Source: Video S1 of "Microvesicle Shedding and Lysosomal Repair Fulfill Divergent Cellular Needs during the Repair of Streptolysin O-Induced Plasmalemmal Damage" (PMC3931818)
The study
The authors expose cultured human cells to streptolysin O (SLO), a bacterial toxin that forms pores in the plasma membrane, and examine how cells respond to the damage and whether they survive. They compare cell types and drugs acting on the cytoskeleton or lysosomes.

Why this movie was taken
It is the basic recording of toxin-treated HEK 293 cells; a companion movie shows cells given only DTT, the reducing agent used to activate the toxin. Cells transiently express annexin A1-YFP (yellow), a protein that binds membrane phospholipids when intracellular calcium is high and is otherwise cytoplasmic, so its location reports calcium entry. Single panel, laser-scanning confocal, ×63 oil lens. Standard conditions in the methods: 25°C, buffer with 2.5 mM calcium, SLO usually 100 ng/ml, added at time 0. The time-lapse spans 2643 s; about 301 distinct frames, so roughly 9 s apart if evenly spaced. No clock or scale bar is visible in the frames seen.

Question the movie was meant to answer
What happens to the cells, their annexin A1 signal and the space around them after exposure to the toxin, and when?

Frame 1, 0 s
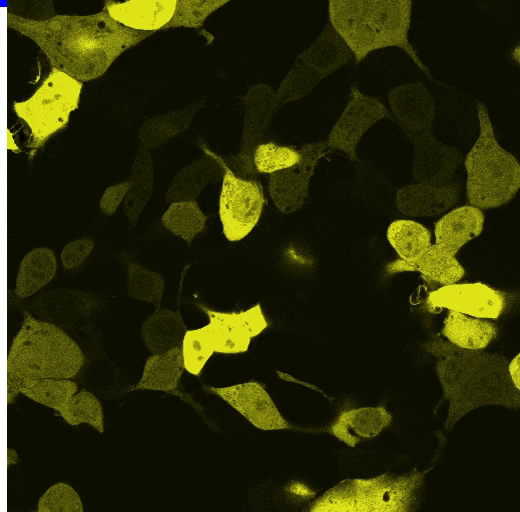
These HEK 293 cells are intact, and their cytosolic calcium is probably still at rest: annexin A1-YFP fills nearly every labelled cell body evenly, with no bright rim at the plasma membrane. It also enters many nuclei, where nucleoli stand out as darker spots, while small round dark holes in the cytoplasm are probably vacuoles or other organelles that exclude it. The cells are spread and angular, some with thin processes touching neighbours. Brightness varies widely because transient transfection gives each cell a different dose, so the dark areas may hold unlabelled cells as well as open space.

Normally, pumps and an unbroken membrane hold cytosolic calcium near 100 nM, about four orders of magnitude below the 2.5 mM outside. SLO binds membrane cholesterol and assembles into large pores, through which calcium can rush in and cytosol can leak out. Annexin A1 needs high calcium to bind acidic phospholipids, so its move to membranes would mark serious influx. The experiment asks which cells reach that point, and whether they reseal, shed damaged membrane or lyse.

A few thin labelled loops already lie beside two very bright cells, probably membrane from earlier damage or cell debris, so they cannot be credited to the toxin.

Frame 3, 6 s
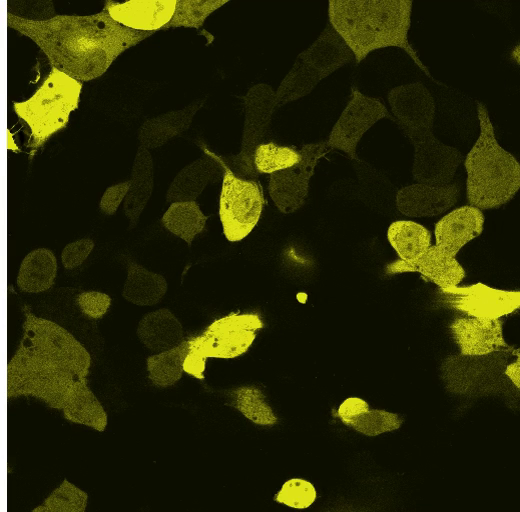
The cells show no sign of calcium entry yet. Annexin A1-YFP still fills their cytoplasm, and no new bright rim or patches mark the plasma membrane. The abrupt change is probably mechanical, caused by adding liquid at time 0 while this image was being scanned: cells in the upper half hardly change, whereas those below shift or change outline, and one bright cell is streaked along the scan lines.

The plane of focus probably moved too. Thin processes and a large spread cell vanish, while a compact, rounded cell appears where there was only an out-of-focus glow. These look like higher slices through the same culture, so the rounder outlines should not be read as toxin-induced rounding or lysis. HEK 293 cells adhere weakly, so flow may also have pushed some aside. SLO must still bind cholesterol and assemble into pores, which in other work usually takes longer than a few seconds.

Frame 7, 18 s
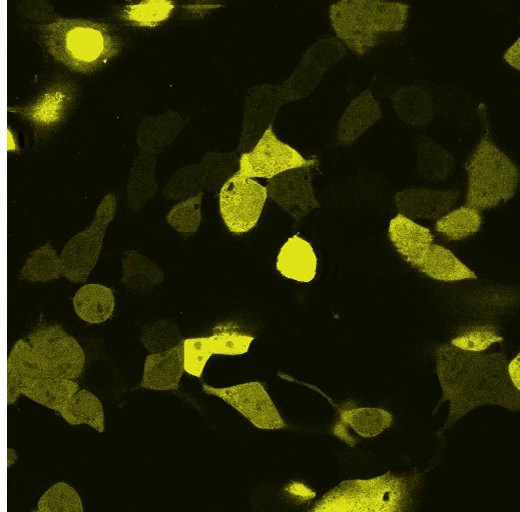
The cells still show no sign of calcium entry. Annexin A1-YFP remains spread through the cytoplasm, with no rim at the plasma membrane even where outlines are sharp, although saturated cells could hide a weak one. SLO may already be binding cholesterol, but any pores have not let in enough calcium to move annexin visibly.

Most of the apparent reshaping again fits a moving focal plane. In the lower half, a thin process and broad, spread cells come into view, as expected nearer the coverslip. In the upper left, angular cells shrink to blurred tops and a very bright round cell appears where there was a glow, as expected higher up. The return of spread cells and processes strengthens the earlier view that their loss was not toxin-induced retraction. The saturated central cell also replaces a faint glow and so probably came into focus, though drift is possible. Some real displacement by liquid flow cannot be excluded.

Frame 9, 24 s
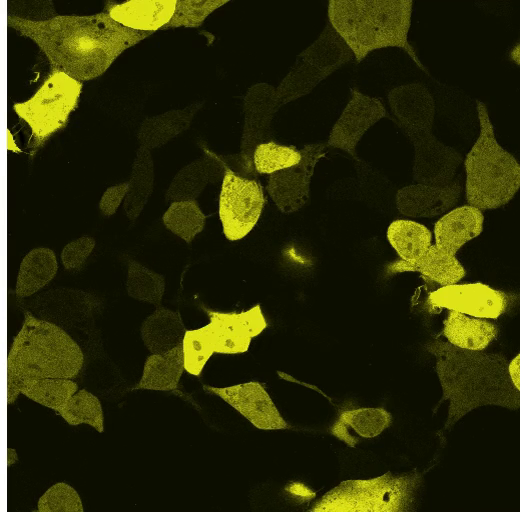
The HEK 293 cells remain intact with no sign of calcium entry: annexin A1-YFP still fills the cytoplasm and has not gathered at the plasma membrane. In the group of touching cells at the right, a broad band of brighter cytoplasm surrounds a slightly dimmer nucleus. This is the resting distribution of the protein, not the thin rim expected if it were binding membrane.

The upper half has now returned to a plane near the coverslip, while the lowest cells, already there, barely change. Angular cells, processes, nucleoli and vacuole-like holes reappear, and the saturated central cell shrinks back to a glow, so focus explains it better than drift. The labelled loops beside the two very bright cells are back too, confirming that they predate any visible toxin response. SLO may be binding or assembling, but no cell yet shows detectable injury, making this a useful baseline for later changes.

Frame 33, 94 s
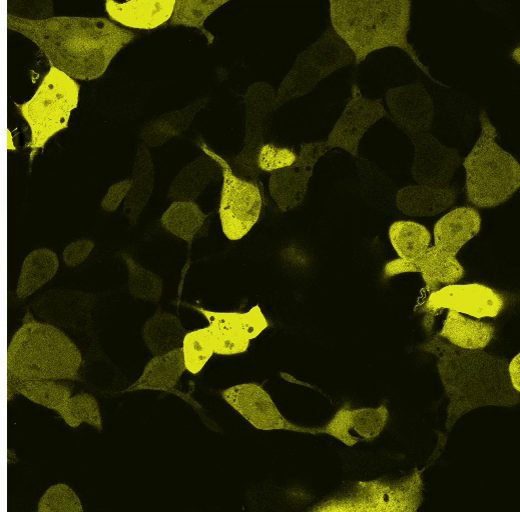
Ninety-four seconds after toxin addition, these HEK 293 cells still show no large calcium entry: annexin A1-YFP fills the cytoplasm with no rim or patches, and no labelled cell has clearly lost its contents. SLO may be binding cholesterol and assembling, or early pores may already leak calcium that pumps and rapid repair hold below annexin A1's threshold, which is high compared with that of several other annexins. This reporter cannot separate those possibilities.

The gradual changes fit a focal plane sinking toward the coverslip. Thin processes emerge, including one that now visibly links two neighbouring cells, while the out-of-focus round cell in the centre fades and a small bright cell shrinks as though cut nearer its underside. Round vacuole-like holes appear in the saturated cell cluster over the last 20-30 s. They probably come from the same shift, though early vacuole swelling cannot be excluded. The old membrane loops persist beside their cells.

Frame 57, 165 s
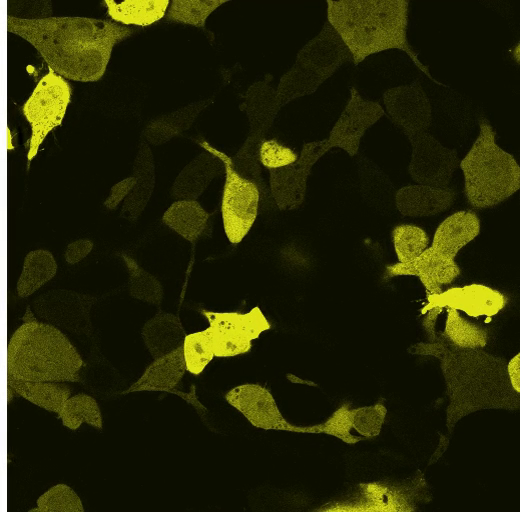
The first plausible cell responses are appearing: a few cells contract and bleb, although annexin A1-YFP shows no clear move to the plasma membrane. The very bright upper-left cell narrows steadily while its large neighbour barely changes, so a focus shift alone is unlikely. It leaves fine strands that look like retraction fibres, and a round, bright ball appears beside it only at the end. Small knobs also appear on the bright cell at the right, below the four-cell cluster.

SLO pores may be admitting enough calcium to activate myosin, but not enough to move annexin visibly. Actomyosin contraction would pull the edges inward and push cytoplasm into blebs where membrane detaches from the cortex. The bright blebs probably hold ordinary annexin-rich cytoplasm, though saturation could hide membrane binding.

The old loops are replaced by the ball and by beaded projections, so they may have been living cell edges rather than debris, as I first suggested.

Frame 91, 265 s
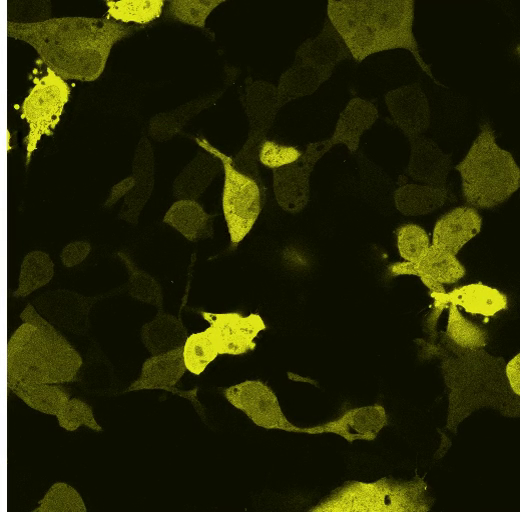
Damage is now escalating in a few cells while most remain intact. The very bright upper-left cell goes from one bleb to a fringe of them, increasing from about 215 s, and its edge becomes ragged by 265 s. Annexin A1-YFP has not visibly moved to its plasma membrane: the bright band is cytoplasm surrounding a paler nucleus that has come into the slice, and the signal stays almost level from the edge inward. The blebs therefore probably hold ordinary cytoplasm, with calcium below annexin's binding threshold, although saturation could hide weak binding. The bright cell at the top edge turns rough and speckled only in the last 20 s.

The bright cell below the four-cell cluster draws in its tapered end, leaving beads and strands, consistent with continued contraction. Beneath it, a process of a dim spread cell rounds into pale lobes from about 200 s, so the response is probably not limited to the strongest expressers. In other work, expanding blebs can hold a sharp calcium rise that stays confined to them [PMC7817837]; neither calcium nor sealing is visible here.

Most other dim cells keep a smooth outline and even annexin, so responses are not synchronous, probably because pore number and repair capacity differ.

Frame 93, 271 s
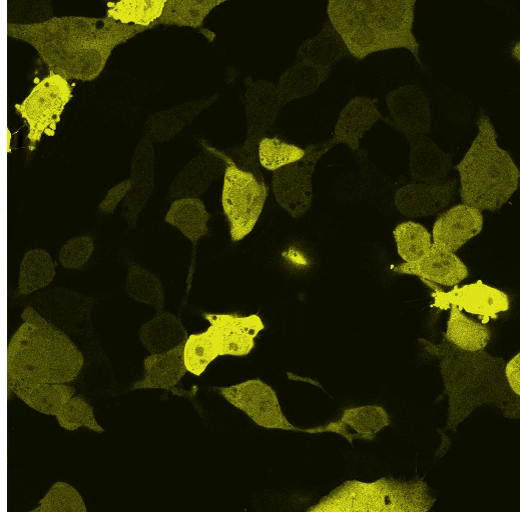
Little of this six-second change is a new response to SLO. Most of it is the focal plane stepping up through the cells within one or two scans: the central glow sharpens into a small bright cell, while the spindle cell and the large cell at the upper right lose much of their thin processes. That loss should not be read as retraction.

The higher slice shows more of the injured cells' blebbing. The bright cell below the four-cell cluster now carries knobs around most of its edge, suggesting that blebs cover its upper surface, although some may be growing. The upper-left cell keeps its blebs, with larger ones at its lower end. Annexin A1-YFP still fills its cytoplasm around a paler nucleus without collecting in a thin rim, so calcium has probably not reached annexin's binding threshold across the cell.

Several cells show more small dark holes, probably organelles at this height, though early vacuolation is possible. Most cells still retain diffuse annexin A1-YFP, with no sign of large calcium entry or lysis.

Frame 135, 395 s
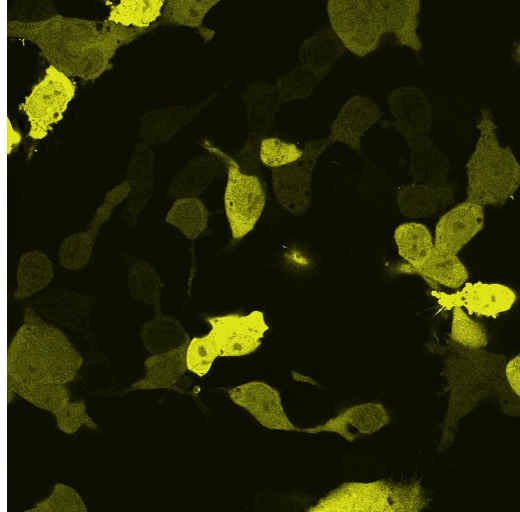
The injured cells are remodelling their blebs rather than progressing to lysis, and blebbing has reached a dim cell. Knobs on the bright cell below the four-cell cluster become most prominent at about 313-333 s, then shrink into a finer fringe by 395 s. The upper-left cell's few large blebs also give way to a rough edge of smaller ones. This fits actomyosin rebuilding beneath blebs and pulling them in, although shedding or a lower focal plane could contribute. The bright cell's tapered end now trails straight strands, probably retraction fibres still attached to the coverslip.

The dim spread cell beneath these buds small pale spheres along its free edge by about 313 s and still carries some at 395 s. They are no brighter than the cell body and lack a rim, as expected for cytoplasm pushed out where membrane leaves the cortex. Heavy annexin expression is therefore not required for blebbing.

Both bright cells keep their annexin A1-YFP and a visible nucleus, so they have not emptied; repair may be keeping pace, but sealing cannot be seen. Most cells keep diffuse annexin without a clear rim. A dim cell above the cluster becomes narrower and rounder in the last 20 s, possibly a new contraction. A small labelled ring below the cluster may be a vesicle of unclear origin.

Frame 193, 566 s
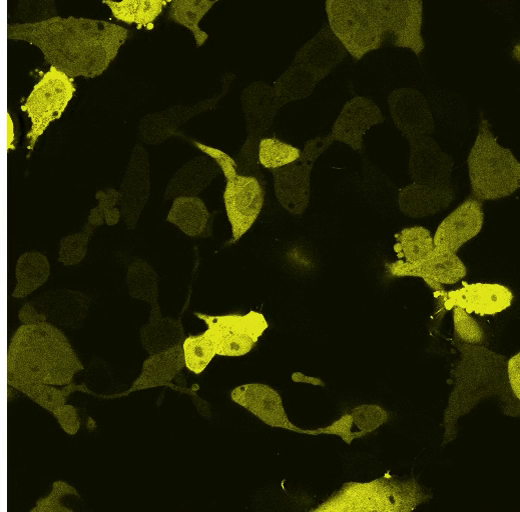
Blebbing is spreading to more cells, and the large cell at the bottom now gives the first convincing sign of annexin A1 gathering locally. At 566 s an intensely labelled knob stands on its edge where one scan earlier there was only thin, dim cytoplasm. It is brighter than the cell's thickest cytoplasm, so a simple outpouching would not explain it; calcium has probably crossed annexin's binding threshold at that spot while the body stays diffuse.

Elsewhere a dim elongated cell at the left begins to bulge at one end by about 481 s and by 566 s carries a cluster of large round lobes. The left member of the cell cluster starts blebbing on its free side at about 537 s, and the rough top-edge cell puts out round blebs at about the same time. The dim spread cell below the cluster blebs again.

These unsaturated blebs are about as bright as their cell bodies and lack a rim, so they probably hold ordinary cytoplasm pushed out by contraction. The staggered onset fits pores accumulating at different rates. The two earlier responders still bleb without emptying, suggesting that repair is limiting the damage.

Longer processes and a fading central glow fit a lower focal plane. The dim cell above the cluster is broad again, weakening my suggestion of contraction at 395 s.

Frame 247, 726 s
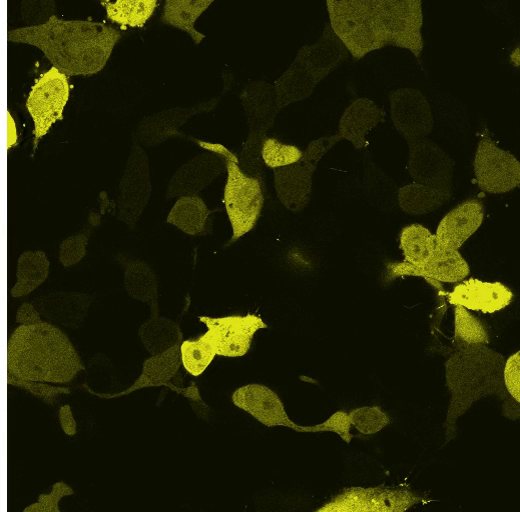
The bottom cell gathers annexin A1-YFP at separate spots on its edge and leaves labelled fragments behind, the pattern expected when locally damaged membrane is isolated. Its bright knob, joined to the edge at 566 s, shrinks and stands apart from it by about 600-615 s, then fades. A second spot at the base of its fibres brightens at 584 s, and at 661-667 s flares into a star more than twice as bright as before, collapsing into a few beads within one scan. The cell stays full throughout. In other work SLO greatly increases release of annexin-bearing vesicles [PMC11398502]; here the separation is clear in the slice, but a link above or below it cannot be excluded. Bright patches also form inside this cell from about 590 s, either on internal membranes or on overlying folds.

Other cells take in or lose blebs. The left cell of the cluster loses its round blebs, mostly by about 646 s, and is nearly smooth by 726 s, yet keeps diffuse annexin. This fits rebuilt cortical actomyosin pulling blebs back, although a lower focal plane contributes, because the dim elongated cell's lobes shrink at the same time.

The cell at the right edge contracts in the last 27 s, losing its tapered shape, with small labelled spheres beside it. No labelled cell has clearly emptied.

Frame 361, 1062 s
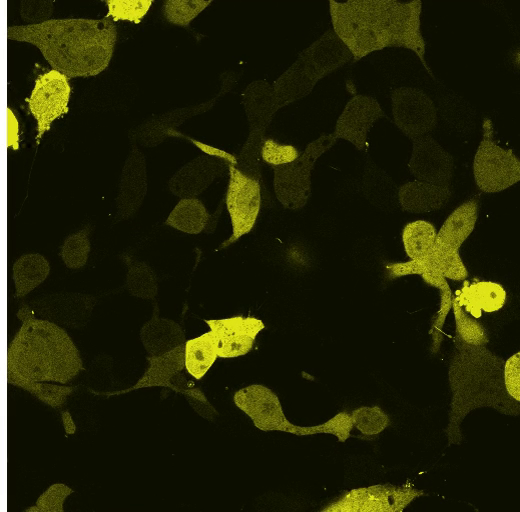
Several injured cells are recovering their shape, which suggests that repair is holding against SLO even though blebbing can recur. The left cell of the cluster puts out a second round of blebs by about 755 s, loses most of them by 838 s and is smooth from 894 s, still with diffuse annexin A1-YFP. The right-edge cell blebs from about the same time until roughly 870 s, then smooths and regains a tapered extension. This fits renewed calcium entry and contraction followed by resealing and cortical rebuilding. A lower focal plane may exaggerate the regained processes, including those below the cluster.

The very bright cell beneath the cluster does the opposite: its tethered end pulls in after about 950 s, and by 1062 s it is rounder, with large blebs at that end. Actomyosin tension has probably overcome its remaining adhesion.

Labelled membrane is accumulating around the cells. The upper-left cell's tail becomes a row of beads on a long thread from about 840 s, probably a retraction fibre, and bright fragments trail from the bottom cell's tip. Tiny specks come and go in the open space; their release is not seen. The bottom cell keeps its bright patches. No labelled cell has clearly emptied.

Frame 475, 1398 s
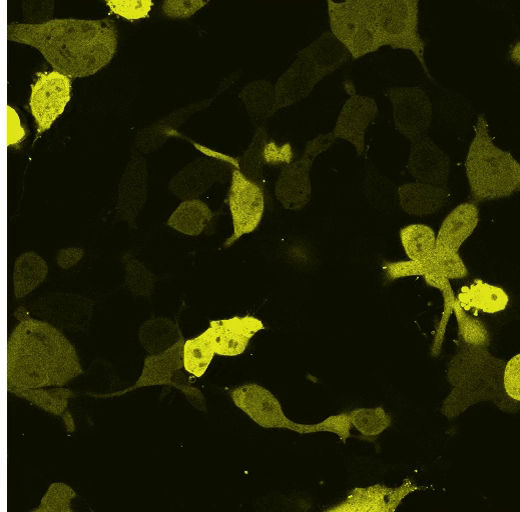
The injured cells alternate between blebbing and recovery, and the cycle now repeats in the most damaged ones. The bright cell beneath the cluster loses most of its large blebs by about 1174-1230 s, then puts out a new crop at the same end by 1342-1398 s. The upper-left cell also forms and loses large blebs, ending with a finer fringe. Repeated calcium entry through new or unrepaired SLO pores could drive this, but cycles of cortical rupture, contraction and actin rebuilding could sustain it without fresh injury.

The right-edge cell spreads from a rounded body into a broad, tapered shape, mostly after 1230 s. Its growing width suggests genuine re-adhesion, strengthening the case for recovery. The cluster's left cell stays smooth and becomes angular.

A free hollow sphere with a bright edge comes into view beside the cluster's process at about 1380-1392 s. That is the appearance expected of a shed vesicle whose annexin A1-YFP has bound the membrane on exposure to high calcium, although no cell is seen releasing it. Labelled threads and specks persist beside the blebbing cell, possibly retraction remnants. Annexin remains diffuse in most cells and no labelled cell has clearly emptied, so calcium control and membrane integrity are largely holding.

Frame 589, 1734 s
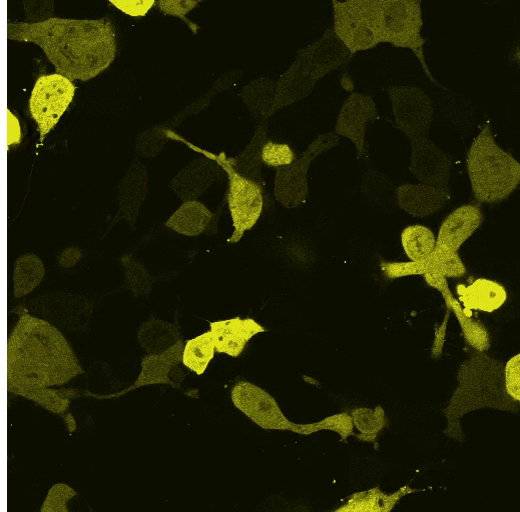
The spindle-shaped central cell gives the clearest evidence of a local calcium surge that is contained and then reversed. Annexin A1-YFP begins to brighten where its long process meets the body at about 1422 s; by about 1451 s the process is studded with bright blebs and one is a hollow ring, as expected if annexin has moved to its membrane. The body stays diffuse and loses about a fifth of its signal by 1504 s while neighbours do not fade, so annexin is probably drawn into the process and bound there.

Within one scan, by 1457 s, a large evenly filled bleb replaces the ring, suggesting that calcium has fallen and annexin has returned to the cytoplasm. The bleb stays about one and a half times as bright as the body to about 1520 s, and the process looks cut off, so a constricted neck probably slows exchange. The bleb then shrinks to a small knob by 1678 s, the process visibly rejoins the body, and the body recovers its signal. This fits resealing and actomyosin retraction rather than wholesale shedding.

Hollow spheres drift near the cluster during the same period, and one is in the open space at the end; their source is unseen. The upper-left cell becomes smooth, leaving beads at its tail, and the cell beneath the cluster loses many blebs. Both keep their annexin, strengthening the case for recovery.

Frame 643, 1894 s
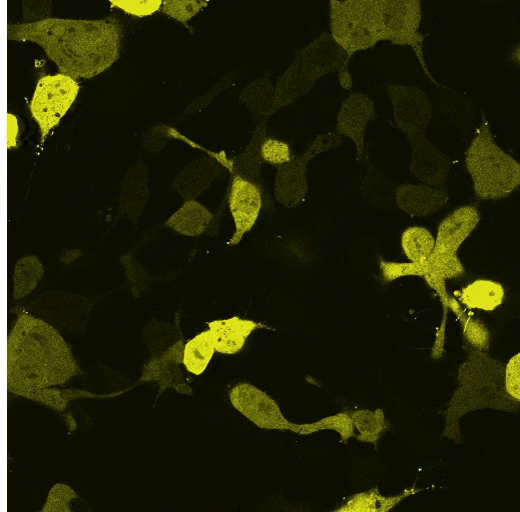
The cells are mostly settling, and labelled membrane is being left in the space around them. The very bright cell beneath the cluster loses most of its blebs by 1894 s: one large round bleb persists to about 1867 s, then only small beads remain beside a smoother edge. Bright threads emerge below it over the last minute, probably retraction fibres or drawn-out membrane. Its cytoplasm stays full, which fits retraction or shedding without lysis.

Hollow loops appear above the upper-left cell by about 1752 s, sharpen and stay, while a small ring persists in the open space near the main cluster. Their bright edges suggest annexin A1-YFP on membranes exposed to high calcium, as expected for leaky shed blebs; in other work, annexin fully bound to the membrane of shed vesicles was taken to mean that calcium inside exceeded the level in the cell [PMC11398502]. Neither release nor origin is visible here.

The focal plane has probably sunk slightly: fine processes sharpen and small round profiles shrink. The narrower neck of the spindle cell's process could therefore be a lower slice, not renewed constriction. Most cells keep diffuse annexin, so calcium control still holds.

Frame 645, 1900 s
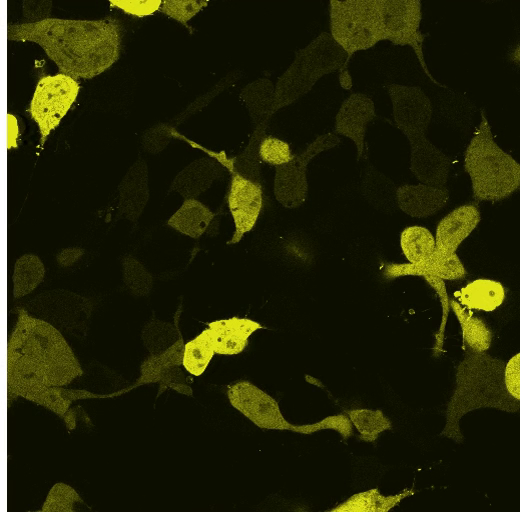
The cells show no convincing new response to SLO: annexin A1-YFP stays diffuse in the unsaturated cells, none gains a clear membrane rim, and none empties. Many unrelated cells change profile together within one or two scans, so the focal plane probably jumped upward, perhaps after a pause to refocus. A nucleus comes into view in the lower-right member of the cluster and the rounded body below it sharpens, while the cluster's left arm loses its focused tip. The lobed outline of the small cell beside the elongated one becomes angular in the same jump, so this should not be read as bleb retraction.

The very bright cell beneath the cluster keeps knobs at its tethered end and stays full, with strands still below it. The small ring in the open space now sharpens into a hollow outline, supporting a vesicle with annexin A1 on its membrane, though its source remains unseen. Overall, recovery is holding.

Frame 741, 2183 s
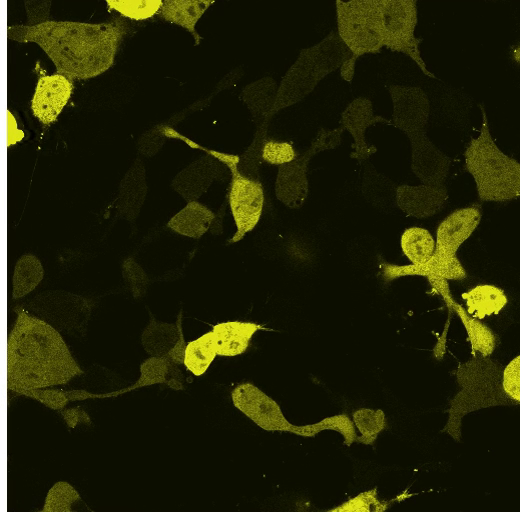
SLO-treated cells are still entering and leaving bouts of blebbing more than half an hour in, so the recovery I described at 1900 s is incomplete. The very bright cell beneath the cluster pushes out a large round bleb by 1994 s, keeps it to about 2088 s, then loses it by 2183 s, leaving a fringe of small knobs. The cell stays full of annexin A1-YFP, consistent with cortical rebuilding and retraction, although shedding is possible.

New or renewed responses appear in other cells. The bottom cell's tapered tip brightens sharply at 2183 s while its body stays diffuse, probably another local calcium rise binding annexin there. The small cell beside the elongated one bulges from about 2088 s, then rounds up. A dim cell above the cluster narrows from about 2136 s and carries blebs at its lower tip from about 2153 s. Late pores or renewed contraction could cause either.

Several saturated cells look dimmer and more mottled at the end. Because fine processes sharpen and nuclei drop out as well, a lower focal plane is more likely than leakage. Curled threads beside the cluster's process and the hollow ring persist, and no labelled cell clearly empties.

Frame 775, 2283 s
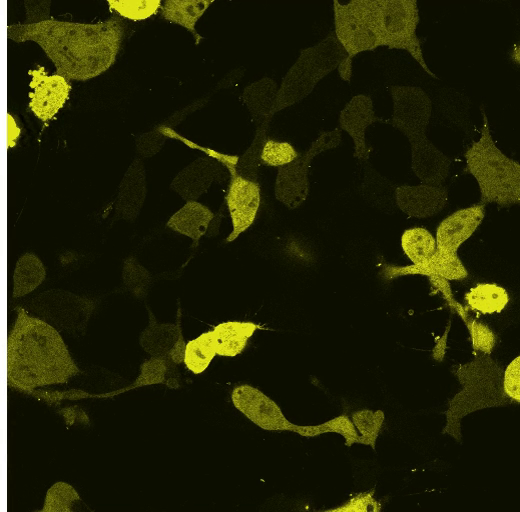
SLO-treated cells are still responding out of step, some relapsing while others recover. The very bright upper-left cell, with only fine beads at 2183 s, puts out round blebs at its upper end and one side by 2201 s. They multiply into a grape-like cluster by about 2251 s and persist. Renewed calcium entry or weakened cortex could explain this second bout; the cell stays full, so blebbing does not mean lysis.

The spindle cell's process brightens at one spot from about 2265 s, more strongly by 2283 s, while its body stays diffuse. This is the process that flared at about 1451 s, so a new local calcium rise may be gathering annexin A1-YFP on membrane there, although a small bleb or fold is possible and no hollow rim is visible. The bottom cell's bright tip does the reverse, fading by about 2206 s and leaving beads along its fibres, as expected if a brief local rise is contained.

Meanwhile, the bright cell beneath the cluster exchanges its large knobs for fine beads, and the dim cell above loses its tip blebs and broadens. Both fit cortical recovery, though a lower focal plane may contribute. No labelled cell clearly empties.

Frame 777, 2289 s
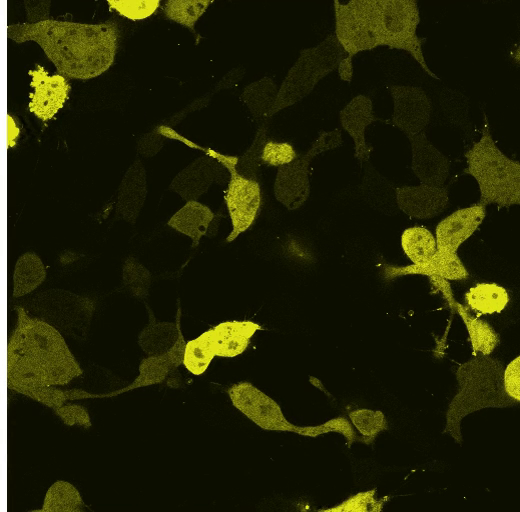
The cells show little response in these six seconds that can be credited to SLO, because most of the change is an abrupt shift of focal plane, probably a refocus. Unrelated cells change profile together within one scan: nuclei in the saturated pair become clearer, a thin process near the small cell beside the elongated one sharpens, and a process below the cluster shows a splayed foot with fine threads. The small cell's rounder outline should therefore not be read as contraction, and its faintly brighter edge is too slight to show annexin A1 binding.

The spindle cell's bright spot survives the shift as a sharp, knobby patch while the body stays diffuse. This makes a defocus artefact less likely and fits small blebs or locally bound annexin A1, probably after a confined calcium rise. The upper-left cell is still blebbing, the hollow ring persists, and no labelled cell clearly empties.

